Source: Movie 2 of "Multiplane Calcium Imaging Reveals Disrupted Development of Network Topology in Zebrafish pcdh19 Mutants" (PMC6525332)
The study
The authors use two-photon calcium imaging of living zebrafish larvae at 3 to 6 days post-fertilization (dpf) to study how functional brain networks develop, in wild type and in mutants lacking the cell adhesion molecule protocadherin-19 (pcdh19).

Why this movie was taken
It is the example recording from a pcdh19 mutant larva at 3 dpf; Movie 1 is the wild-type counterpart. The larva is unanaesthetized, embedded dorsal side up in agarose, with no stimulus described. Nearly all neurons express the calcium sensor GCaMP6s (shown in grey, brighter when calcium rises). Recordings sample the midbrain and hindbrain. Single panel: each frame is a maximum intensity projection of all imaged planes (12 sections, 10 µm apart), lightly blurred for display. Volumes were collected every 1 s for 15 min, with the first minute removed before analysis; the movie has 424 frames, so whether it is shortened or subsampled is unsure. No clock, scale bar or region labels are visible in the supplied frames.

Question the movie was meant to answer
What does spontaneous neural activity look like across the brain of a pcdh19 mutant at this age, in space and over time?

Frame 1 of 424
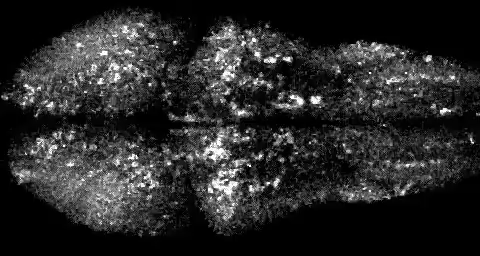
Neurons across this 3 dpf brain carry GCaMP6s, whose fluorescence rises when action potentials and synaptic input let calcium into the cell. Judging by shape, the two broad lobes at the head end are the optic tectum. Behind the cleft at the midbrain-hindbrain boundary lie the cerebellar region and anterior hindbrain, then the caudal hindbrain, which tapers toward the spinal cord. The two halves flank a dark midline, probably ventricle and cell-poor tissue. At this age newborn neurons are still wiring up, and in developing circuits generally they fire spontaneously, often together with connected neighbours. Pcdh19 is a homophilic adhesion molecule; earlier zebrafish work linked it to columnar organization of tectal neurons, and human PCDH19 mutations cause epilepsy. The recording asks how unstimulated activity is organized when it is missing.

Here the signal is patchy: small bright spots, probably single somata or small groups, are scattered through a dimmer tectum, while denser clusters sit just behind the boundary on both sides, without matching exactly. Fainter lengthwise streaks in the caudal hindbrain may be axon tracts or rows of cells. No brain-wide discharge is evident. One frame cannot separate firing from high resting calcium or strong sensor expression, and the projection merges cells at different depths.

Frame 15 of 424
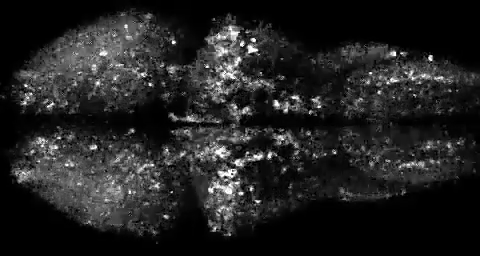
Different parts of the hindbrain take turns being active while much of the cerebellar region stays bright. Lateral groups in the anterior hindbrain, bright on both sides for roughly the first nine frames, fall quiet together over about five frames. Lateral strips in the caudal hindbrain flare on both sides in the same period and dim with them, leaving rows nearer the midline more prominent. Paired shutdown like this suggests commissural connections or shared input, so some left-right coordination is present without Pcdh19.

Nearer the midline, an oblique row of anterior hindbrain cells strengthens on one side, while a few compact lateral cells stand out on the other. Medial cerebellar cells on the row's side, at first far brighter than their counterparts, begin to dim. These changes show that some of the earlier patchiness was real firing, whereas the persistently bright clusters could be firing repeatedly or simply have high baseline fluorescence.

The tectal lobes brightened briefly and diffusely midway, more in one than the other, then returned to a dim state with scattered spots. This was probably shared synaptic input to neuropil, though compression smooths this area. No discharge recruited the whole brain.

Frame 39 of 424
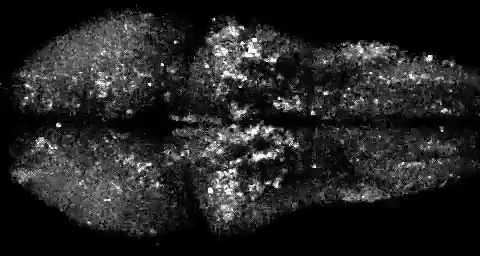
The two sides of the medial anterior hindbrain are recruited at different times, while lateral groups switch on together. On one side, an oblique band and neighbouring midline cells flare early in the interval as the oblique row across the midline sinks to its dimmest. The band later fades as the row recovers, and medial cells beside the row rise last, becoming strongest in the current frame. Reciprocal inhibition across the midline could produce this: in older larvae, clusters in rhombomeres 2-3 alternate between sides, and evidence suggests mutual inhibition through lateral GABAergic cells [PMC4841782]. One exchange cannot distinguish that from independent bursts.

The medial cerebellar populations shift more slowly. The row's side fades until both sides are about equally bright, then regains the lead as its counterpart dims.

Lateral anterior groups, quiet since the previous frame, light up on both sides within the last two frames. The caudal lateral strips also brighten bilaterally, once late in the middle of the interval and again at the end, as the medial rows weaken. This repeats the earlier pairing and favours a recurrent, shared drive. The tectum shows only sparse, changing spots, and no seizure-like discharge spreads across the brain.

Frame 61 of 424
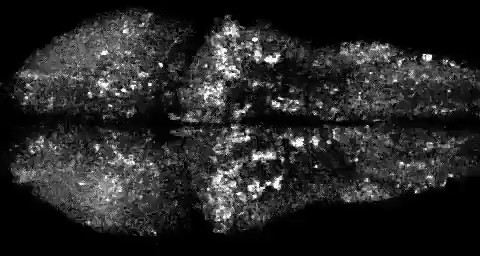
The anterior hindbrain moves from one-sided activity toward a more bilateral pattern, as the medial cerebellar populations switch sides. Medial groups on the side that led at the previous frame dip, partly recover, then lose extent by the end, leaving only compact clusters, while a few cells farther caudal near the midline light up. Late in the interval the cerebellar region on that side dims as the opposite one brightens beside the midbrain-hindbrain boundary. The two trade places over about fifteen frames, which again suggests crossed inhibition or alternating drive, but slower than among the medial groups.

Lateral groups on both sides, dim midway, become bright together in the current frame. Simple left-right alternation therefore does not explain all of this region; groups with different crossed connections or inputs probably coexist. One short oblique row stays bright throughout, consistent with sustained firing or high baseline calcium.

In the caudal hindbrain, both lateral strips are active early, but later one briefly brightens while the other is dim, so their coupling is not obligatory. One tectal lobe ends with a local diffuse glow, probably neuropil input. Activity remains regional, without a brain-wide discharge.

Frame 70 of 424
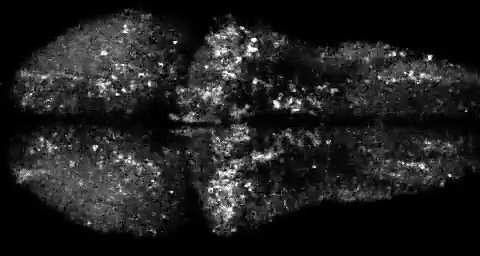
Paired hindbrain groups now switch off together while medial anterior groups shift in favour of one side. The lateral anterior clusters that were bright together in the previous frame persist for most of the interval, then fade on both sides at nearly the same time. This joint shutdown strengthens the case for shared or crossed drive. GCaMP6s reports calcium slowly, so firing probably fell before the signal did.

Nearer the midline, one side keeps its compact cluster and adds cells laterally and caudally, while the opposite row weakens. Crossed inhibition could explain this, but so could independent bursts. The short oblique row also dims somewhat, so high baseline calcium alone is a less likely explanation for its earlier brightness.

In the caudal hindbrain, both lateral strips fade late as more medial rows stand out on both sides, repeating the earlier bilateral lateral-to-medial handover. The tectal glow faded early, leaving scattered spots, and no brain-wide discharge appears.

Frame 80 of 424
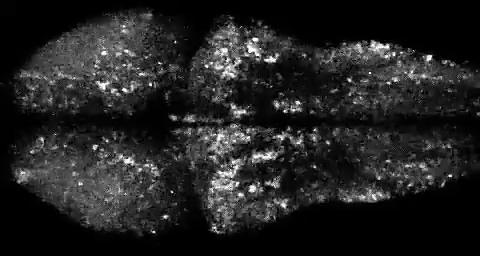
Lateral neuron groups in the anterior and caudal hindbrain switch back on together, on both sides. After their joint shutdown in the previous interval, the caudal lateral strips rebrighten late as the medial rows fade. At about the same time, lateral anterior clusters gain bright cells on both sides, more widely on one. This second joint change suggests that a shared input or long-range connections link the two regions across the midline, still operating without Pcdh19.

Before that, the medial anterior hindbrain on the side that had weakened recovers: its oblique row strengthens, then cells along the midline light up and partly dim by the end. The matching oblique and midline cells across the midline stay dim meanwhile, as crossed inhibition would predict. The compact cluster farther caudal on that other side stays active and loses only some brightness, so it probably belongs to a different circuit.

The medial cerebellar populations switch sides. The cluster's side dims over most of the interval while its counterpart on the row's side becomes the brighter one. The tectum changes little, and no brain-wide discharge appears.

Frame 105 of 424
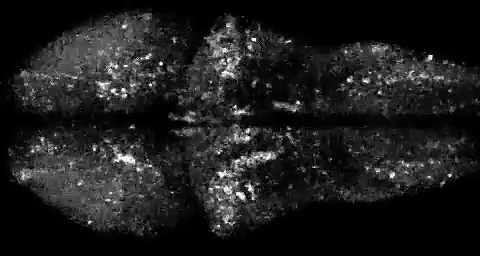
Lateral groups in the anterior and caudal hindbrain again fire together on both sides, while the medial anterior hindbrain makes a small side-to-side exchange. The caudal strips dim, then rebrighten bilaterally late in the interval, at the same time as the lateral anterior groups. The anterior groups shut off first and the strips outlast them by a few frames, leaving the medial rows more prominent in the current frame. The shared onset supports a common drive, and the different durations suggest that each region also has its own persistence or inhibition.

Near the midline, the oblique row dips as midline cells across from it flare weakly, then recovers as they fade. Neighbouring cells on the row's side flare together with the lateral groups and quiet afterwards. The opposite compact cluster stays active through all of this, so it does not take part in the exchange.

The medial cerebellar population on the row's side loses its lead midway as the other side rises, and the two end nearly equal. A medial tectal group on the row's side brightens and stays local, with no brain-wide discharge.

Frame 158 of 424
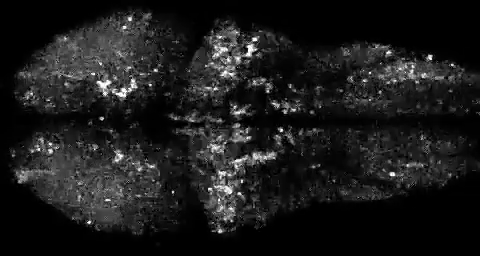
The medial anterior hindbrain now alternates repeatedly between sides. The oblique row dims four times, and each time the oblique and midline cells opposite flare, quieting again as the row recovers. The last exchange is the strongest: the row nearly falls silent for about ten frames, then returns while its opponents go dark. Reciprocal crossed inhibition or an alternating drive would produce this.

The medial cerebellar populations alternate too, but more slowly. The row's side is bright for about twenty frames, the other side takes over for a similar time, and the row's side leads again by the current frame.

Lateral anterior groups fire jointly on both sides twice early on, then once weakly, and stay silent afterwards. Elsewhere in the lateral anterior hindbrain, a compact cluster opposite the row strengthens and persists, while compact cells on the row's side stay active through the first half and then quiet, so shared drive does not set all lateral activity.

The caudal lateral strips brighten bilaterally several times, strongest early, and are dim in the current frame, when medial rows opposite the row stand out. One medial tectal group weakens while its opposite persists. No brain-wide discharge appears.

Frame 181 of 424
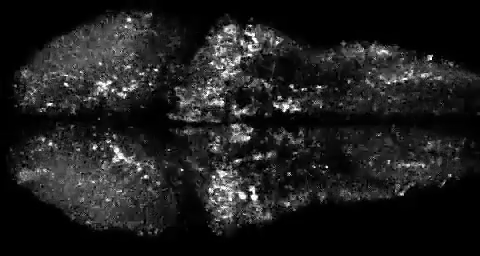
The medial anterior hindbrain makes another side-to-side exchange, and the cerebellar region shifts with it. The oblique row fades over roughly ten frames, along with cerebellar cells near the midline on its own side. Meanwhile, a group opposite the row and the cerebellar region on that side brighten. The opposite group then drops out as the row begins to recover, but the cerebellar activity continues. Repeating the exchange strengthens the case for crossed inhibition or alternating drive. The gradual handover suggests that firing tapers off as cells adapt or lose input, rather than stopping abruptly.

Laterally, a few compact cells on the row's side light up early and stay bright alongside the already active opposite cluster. Sustained activity is therefore possible on both sides, so the earlier difference in duration was not fixed.

The caudal lateral strips brighten bilaterally early, dim, and brighten again more strongly late, mainly opposite the row. In the tectum, the medial group that had weakened recovers, while its opposite becomes more scattered by the end. No brain-wide discharge appears.

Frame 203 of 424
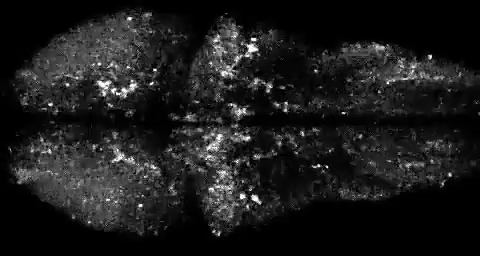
The medial anterior hindbrain completes another exchange, but the cerebellar region follows its own slower course. The oblique row strengthens and cells near the midline on its side light up as the opposite medial group fades. Later the row dims, while a more lateral oblique group on the opposite side strengthens. This repetition still fits crossed inhibition or alternating drive.

Cerebellar activity opposite the row declines gradually near the midline, and the row's side takes over about midway, while the row is still bright. It then keeps rising as the row fades at the end. The earlier suggestion that both shift together therefore needs loosening: a delayed link or separate drive fits better.

Laterally, broad activity opposite the row shrinks early to a compact cluster that then intensifies, while the compact cells on the row's side stay bright, so local persistence can outlast population bursts. The caudal lateral strip returns mainly opposite the row, showing that its coupling to the other side is incomplete. The medial tectal group on that side strengthens and stays local, with no brain-wide discharge.

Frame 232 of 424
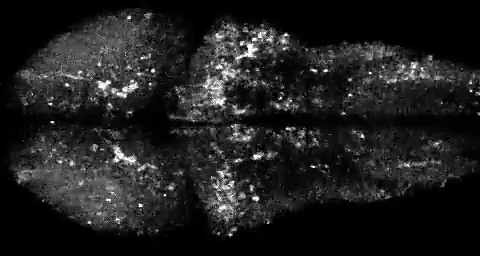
The medial anterior hindbrain makes two quick side-to-side exchanges while the cerebellar region switches sides once, more slowly. Cells near the midline and an oblique group opposite the row flare first, with the row dim. They drop as the row brightens, then both steps repeat. Each phase lasts only about five frames, which strengthens the case for reciprocal crossed inhibition or an alternating drive. Afterwards the oblique group partly returns while the row stays lit, so exclusion between them is not complete.

Late in the interval several regions become more active within two or three frames. The caudal lateral strips flash on both sides, more strongly opposite the row, lateral anterior cells around the compact cluster are recruited, and the tectal lobe on the row's side glows locally, probably from neuropil input. A common arousal-like or sensory input could do this, though the groups peak at slightly different times.

Over the same ten frames, medial cerebellar cells on the row's side go quiet as their counterparts light up. The row does not switch with them, so the cerebellar cells probably have a separate, slower drive. The medial tectal group on the row's side dips, then brightens abruptly during this broader event. No brain-wide discharge appears.

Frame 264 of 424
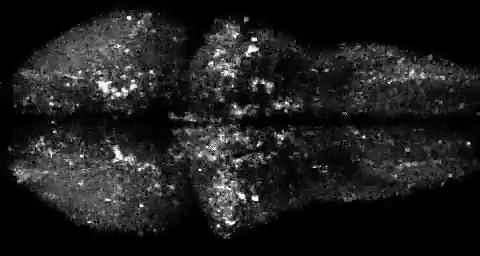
The medial anterior hindbrain repeats its side-to-side exchange, nested inside a slower cerebellar switch. Early on, the oblique row dims as the opposite oblique group and nearby midline cells flare. That group fades as the row strengthens and holds for about ten frames, then it relights in the current frame while the row weakens. This return fits crossed inhibition with gradual fatigue, or an alternating drive. However, a more caudal medial group on the row's side is active during the opposite flare, so the exchange divides cell groups, not whole halves.

Medial cerebellar cells opposite the row stay bright through its first dimming, then quiet over roughly ten to fifteen frames as their counterparts rise. These remain active as the row fades, supporting a separate, slower drive.

Lateral recruitment opposite the row collapses early, and its compact cluster later re-intensifies, suggesting renewed bursts. The tectal lobe on the row's side flashes diffusely once, probably from neuropil input. No brain-wide discharge appears.

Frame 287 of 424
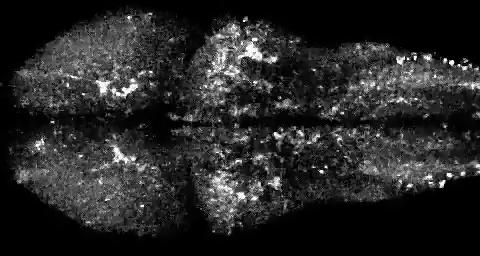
A burst recruits the caudal end and parts of the anterior hindbrain at once: large, discrete neurons in a row along each lateral edge of the caudal hindbrain and rostral spinal cord switch on within one frame and are bright together in the current frame. Some of these edge cells brightened faintly during earlier joint bursts of the lateral anterior groups, but never as a full row. Those anterior groups, silent on the row's side for a long time, fire again on both sides with the edge cells, and lengthwise streaks nearer the midline brighten too. This could be a movement attempt by the unanaesthetized larva, or touch-like sensory input; the large edge cells may be Rohon-Beard sensory neurons of the cord and similar sensory cells along the lateral hindbrain margin [PMC7607007]. Neither cell type nor movement can be confirmed here.

Before this, the lateral strips brighten bilaterally three times and fade, so they do not simply build into the event.

The oblique row and the medial cells opposite alternate twice, and the opposite oblique group is rising again as the burst begins. Medial cerebellar cells on the row's side weaken by the end as the opposite side rises. The tectum barely joins in, so the recruitment is not brain-wide.

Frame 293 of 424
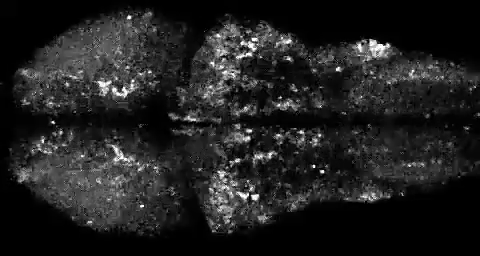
The neurons recruited by the burst fall quiet together, and the medial anterior hindbrain makes one quick exchange in its wake. The large edge cells, medial streaks and lateral anterior groups dim over about four to six frames, with a few edge cells lasting longest. This suggests one brief burst rather than continued firing, because slow calcium clearance and GCaMP6s decay alone could produce such a tail. It still cannot separate sensory input from a movement attempt.

Right after the burst, the midline cells and oblique group opposite the row flare while the row sinks to its dimmest. By the current frame they have faded and the row is bright again. The burst may have pushed the alternating circuit to one side, or the exchange may have been due anyway.

In the current frame the caudal lateral strips switch on within one frame, strongly opposite the row and weakly on its side. This abrupt, paired but unequal onset again suggests shared drive with loose coupling. They may be resuming their own rhythm or rebounding after the burst; one sequence cannot tell.

Medial cerebellar activity now favours the side opposite the row. Laterally, the cluster opposite the row breaks into smaller active groups, while compact cells on the row's side stay bright. The tectum changes little, and no brain-wide discharge follows.

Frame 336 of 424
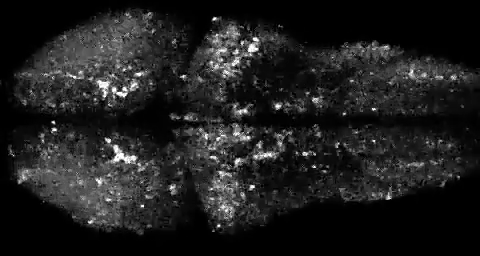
Medial cerebellar populations on the two sides trade activity three times, their fastest run of alternation so far. Activity moves from the side opposite the oblique row to the row's side, returns, and by the current frame has switched again. Each phase lasts roughly 15 frames, favouring reciprocal inhibition or an alternating drive. The row dims early as the oblique and midline cells opposite flare, brightens as they fade, dips and recovers on its own schedule. Late on, it is bright while cerebellar cells on its side are still quiet, which again argues for separate drives.

Laterally, broad recruitment opposite the row collapses to a compact cluster that intensifies and persists. The long-bright compact cells on the row's side fade, so their earlier brightness was at least partly activity rather than fixed baseline.

The caudal lateral strips brighten bilaterally three times, and once almost only opposite the row, so paired firing is their usual but not their only mode. Medial rows are bright during the first bilateral event, weakening the idea of strict lateral-medial inhibition. The medial tectal group on the row's side strengthens locally, and the same lobe flashes diffusely once, probably from neuropil input. No brain-wide discharge appears.

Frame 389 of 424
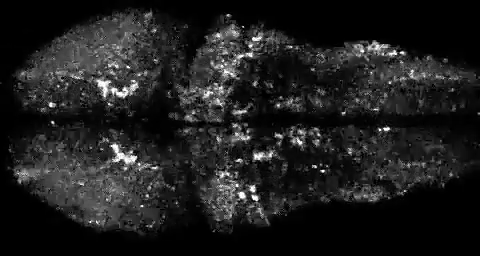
The medial anterior hindbrain makes a brief and then a full exchange while the medial cerebellar populations switch sides once, more slowly. The oblique row first dips as midline cells opposite flare briefly, and recovers. It then weakens and falls nearly silent as midline cells and an oblique group opposite flare together. The midline cells fade first, partly relight, and the oblique group lasts longer, and the row is bright again in the current frame. This order fits crossed inhibition or alternating drive, with recovery as the opposing burst ends. A more caudal medial group on the row's side stays active as the row quiets, so cell groups alternate, not whole halves.

Cerebellar cells on the row's side hold for about 35 frames before their counterparts take over, so the roughly 15-frame phase noted earlier is not a fixed period.

Laterally, several cells on the row's side relight and narrow to a few persistent ones, while the opposite cluster thins and partly recovers. The caudal strips brighten bilaterally early and again several times late, usually more strongly opposite the row. Medial tectal groups persist on both sides, probably through sustained local firing or high baseline calcium, and no brain-wide discharge appears.

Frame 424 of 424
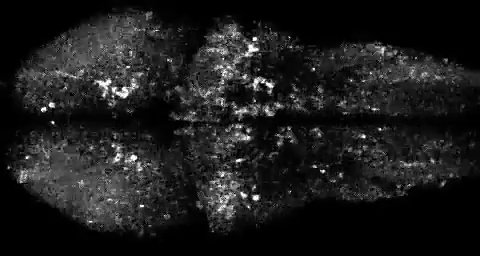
The medial anterior hindbrain flips sides three more times before the recording ends. The oblique row falls silent as the oblique group opposite and nearby midline cells flare. The row then relights while they are quiet, and by the current frame they are bright again and it is silent. Each phase lasts roughly ten to fifteen frames, strengthening the case for crossed inhibition or alternating drive, still present without Pcdh19. The more caudal medial group on the row's side fades gradually across both phases, so it follows another input.

The medial cerebellar populations switch sides twice. The row's side takes over early as its counterpart fades, and the counterpart regains the lead in the last third. These switches nearly coincide with none of the row's phases in a fixed order, so the two alternations remain only loosely linked. Opposite the row, lateral recruitment spreads caudally and then collapses to its compact cluster, while compact cells on the row's side dim and partly relight.

The long-bright medial tectal group on the row's side breaks into a few cells late on, while its counterpart persists. Its brightness was therefore at least partly activity, not only baseline. The same lobe flashes diffusely twice near the end, probably from neuropil input. Activity stays regional, with no brain-wide discharge.

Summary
GCaMP6s reports calcium entering neurons as they fire or receive synaptic input. In this 3 dpf brain, small groups take turns being active on a background of persistently bright cells. Movie time per frame is uncertain, so I give frame numbers.

Two populations alternate across the midline from start to end. In the medial anterior hindbrain, an oblique row and midline cells on one side oppose a matching pair on the other, with about two dozen switches, often 5 to 15 frames apart. Medial cells in the cerebellar region switch about fifteen times, usually 15 to 35 frames apart. Crossed inhibition or alternating drive could explain both, but their differing schedules suggest separate drives.

Other groups fire on both sides together. Lateral anterior groups burst jointly at frames 1-9, 39-45, 55-67, 79, 93-99, 110-119 and 287. The caudal lateral strips recur bilaterally throughout, though often unequally. At frame 287, large cells along both caudal edges fire with the lateral anterior groups, then quiet over about four to six frames. The tectum shows mostly small local groups with occasional diffuse glows, probably neuropil input.

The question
Spontaneous activity in this pcdh19 mutant is regional, recurrent and strongest in the hindbrain. Neighbouring cells are active together in groups, some paired across the midline and others alternating. Frames 70 and 424 show opposite states of the medial anterior hindbrain; frame 181 shows cerebellar activity biased to one side; frame 287 shows the widest event. No brain-wide discharge appears.

The wild-type larva in Movie 1 alternates in the same two places, with similarly strong opposition between sides. Neither alternation therefore needs Pcdh19. The movie answers the descriptive question clearly for space but only partly for time, because the frame interval is uncertain, GCaMP6s is slow and projection merges depths. One larva of each genotype cannot show what losing Pcdh19 changes.

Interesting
1. The alternating medial cells resemble, in position and in having a midline and a more lateral cluster on each side, the rhombomere 2-3 circuit that biases turning and gaze in older larvae [PMC4841782, PMC5608914]. It may already run at 3 dpf. I am confident of the alternation, less so of identity. The slower pair may lie in the cerebellum or in the hindbrain beneath it, since depths are merged. Eye and tail recording, then blocking inhibition or ablating one side, would test both.

2. Nearly all edge cells fire at frame 287, and some brightened faintly with earlier lateral anterior bursts. They may be Rohon-Beard and similar hindbrain sensory neurons [PMC7607007], activated by touch or a movement attempt. The event is clear, but the identity is a guess. A Rohon-Beard marker line with motor nerve recording would help; persistence under neuromuscular block would argue against movement feedback.

3. Medial tectal groups in similar positions on both sides become prominent (frames 181, 287), but by frame 424 one has broken into a few cells while the other persists. They could be immature assemblies with sustained bursting. Some activity is likely, but high baseline may contribute. Baseline-corrected single-cell traces, eye removal and several wild-type siblings would separate these.

